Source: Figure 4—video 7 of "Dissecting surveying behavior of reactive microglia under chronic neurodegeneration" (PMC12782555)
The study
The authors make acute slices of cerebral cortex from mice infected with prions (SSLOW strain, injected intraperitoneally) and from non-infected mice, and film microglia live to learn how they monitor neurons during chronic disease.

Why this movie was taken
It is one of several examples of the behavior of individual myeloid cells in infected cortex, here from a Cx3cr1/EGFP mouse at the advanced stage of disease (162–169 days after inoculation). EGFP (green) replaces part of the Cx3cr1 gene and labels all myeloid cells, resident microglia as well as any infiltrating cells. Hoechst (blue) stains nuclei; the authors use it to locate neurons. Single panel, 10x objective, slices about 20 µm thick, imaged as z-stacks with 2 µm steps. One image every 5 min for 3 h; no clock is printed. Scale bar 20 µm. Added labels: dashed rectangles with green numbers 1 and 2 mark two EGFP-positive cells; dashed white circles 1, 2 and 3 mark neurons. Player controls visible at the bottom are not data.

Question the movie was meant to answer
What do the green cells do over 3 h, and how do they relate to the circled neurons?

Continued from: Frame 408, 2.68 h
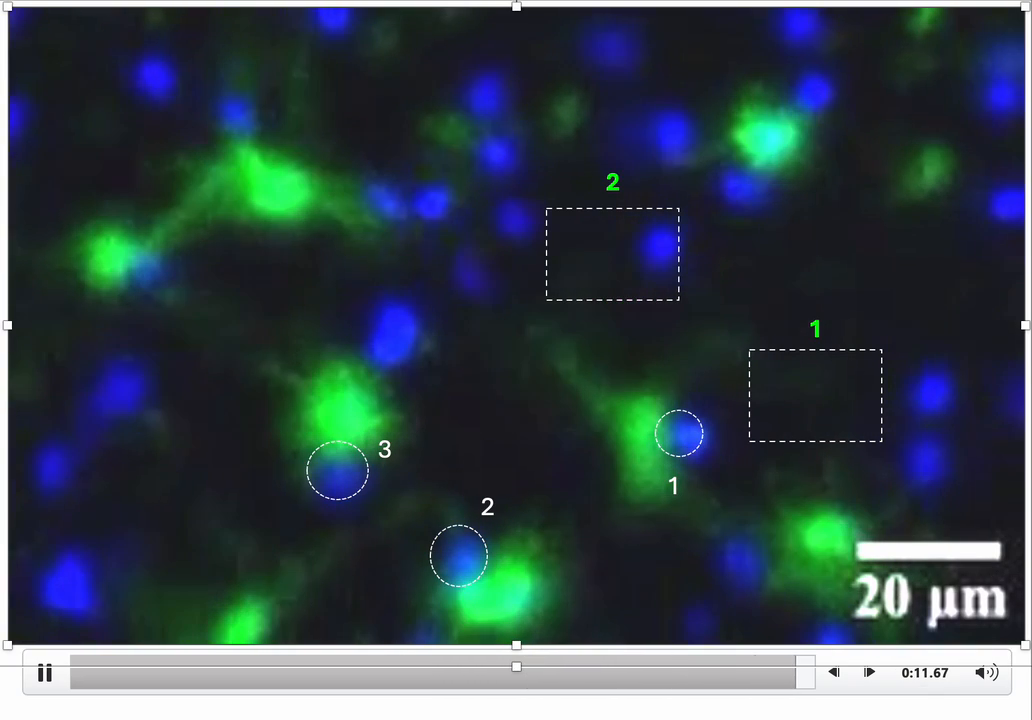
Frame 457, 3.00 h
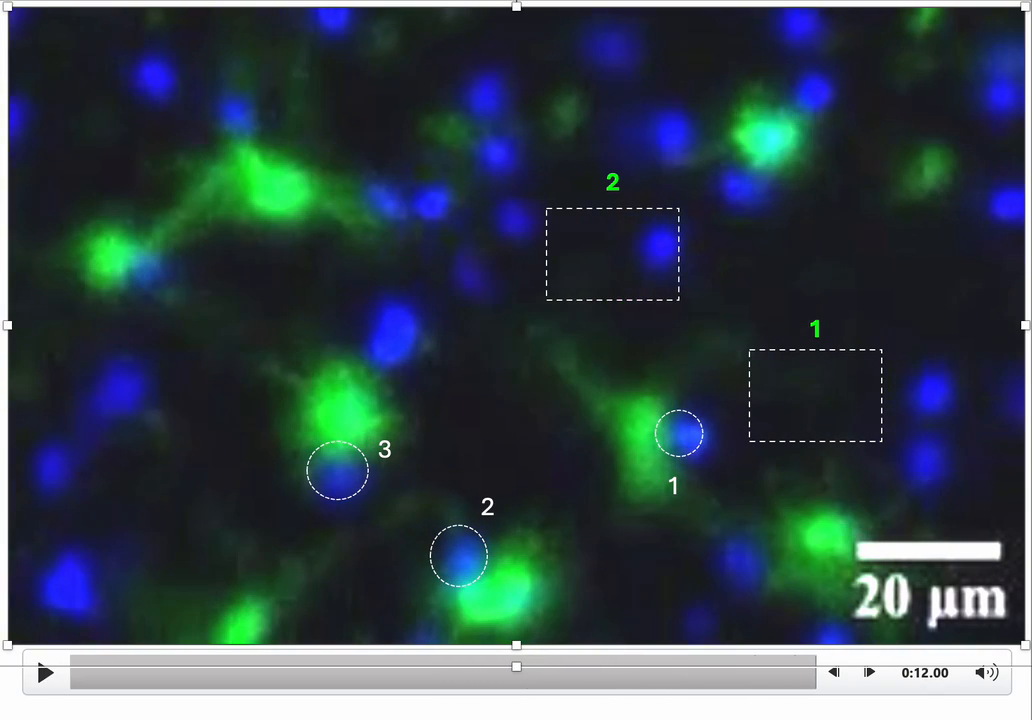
The microglia and neurons are not followed any further here: the recording has shown its last image since about 2.68 h and the player has stopped, so the identical branches and bodies reflect a held frame, not cells that became quiet or contacts that stabilised.

The final state still shows how differently these reactive cells behaved. Cell 1 crawled past neuron 1 and now lies far from its starting box, linked to the leftmost cell. Cell 2 left its own box, drew its body up to neuron 1 and stayed at its flank while its branches turned over. The cell at neuron 2 stayed associated throughout, but slid from over the nucleus to beside it. At neuron 3, the upper cell stayed while the lower one withdrew its arm and kept only a short process that falls short. Reactive microglia here can therefore travel, settle or probe briefly, probably according to local cues and adhesion, which this movie does not measure. All three circled nuclei remain visible, and no completed engulfment was seen, although depth leaves membrane contact unresolved.

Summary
Reactive microglia in this infected cortex work as individually motile cells: they extend broad lamellae and arms, sometimes pull their bodies after them, and may stay beside neurons while branches turn over. Times are label times. Imaging starts near 0.38 h on the label, so the slice is about 0.35 h behind early on, level near 1.9 h and about 0.25 h ahead by 2.68 h (2.92 h in the slice); one image step is 5 min. The tissue drifts about 8 µm in all, carrying the circled nuclei into their fixed circles.

From 0.67 to 0.93 h, cell 1 shifts toward neuron 1, where its EGFP merges with cell 2's. It lingers about 30 min while a faint lamella creeps ahead, then streams past between 1.36 and 1.62 h and compacts from 1.72 h beside the leftmost cell. Cell 2 first keeps its body still with a process toward neuron 1, moves from 1.59 h, reaches the flank by 1.92–2.05 h and remains there, cycling an outward arm from 2.35 to 2.68 h.

Neuron 2 keeps its neighbour throughout. Neuron 3 gains a body from above by 1.26 h and loses the arm from below by 2.18 h; only a short process regrows. The image is held from 2.68 h on.

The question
The movie answers partly. The EGFP-positive cells travel, settle or probe. Cell 1 passes neuron 1 (0.93–1.59 h), whereas cell 2 arrives and stays for the last hour of imaging (from 1.92 h). Neuron 2 has lasting association, and neuron 3 has one lasting partner and one transient one (lost by 2.18 h). All three nuclei remain visible, and I saw no completed engulfment. At neuron 2 the cell overlies the nucleus early and lies beside it later, so brief partial envelopment is possible but unproven. In fixed prion-infected cortex, partial envelopment is common and full engulfment rare (PMC11601909).

Identities are less certain while cells 1 and 2 overlap (0.80–1.45 h), and depth hides membrane contact. In the paper's non-infected movie, nine ramified cells shifted their bodies less than 6 µm in 3 h, against roughly 25 µm for cell 2 and over 80 µm for cell 1. That fits a change with disease, but it is one slice each, and some aged uninfected microglia also migrate (PMC13365027).

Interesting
1. Cell 1's EGFP mass covers roughly 45–50 µm between 0.93 and 1.59 h, averaging 1 µm/min. The motion is uneven: a pause at neuron 1, then about 40 µm in 20 min (2 µm/min), through lamella, stretching and rear release. This could be a microglion or an infiltrating cell, though recruitment in prion disease is thought to be minimal (PMC11601909). I am fairly sure of travel, not of cell type. Test with P2RY12/TMEM119 and CCR2 labels, and myosin or ROCK inhibitors.

2. Cells 1 and 2 meet the same neuron, but only cell 2 stays. Its earlier process may have provided adhesion, or the cells may differ in state. This is a guess from one pair. Test by tracking many encounters with P2Y12 or integrin blockade, then staining the same cells.

3. The cell at neuron 2 slides about 7 µm relative to the tissue, from over the nucleus to beside it. Most of this happens by 1.26 h, and it then stays within about 2 µm. It may be loosening an early envelopment into a side contact, or moving at another depth. I am fairly sure of the shift, less of attachment. Test with high-resolution 3D imaging and a neuronal membrane label.

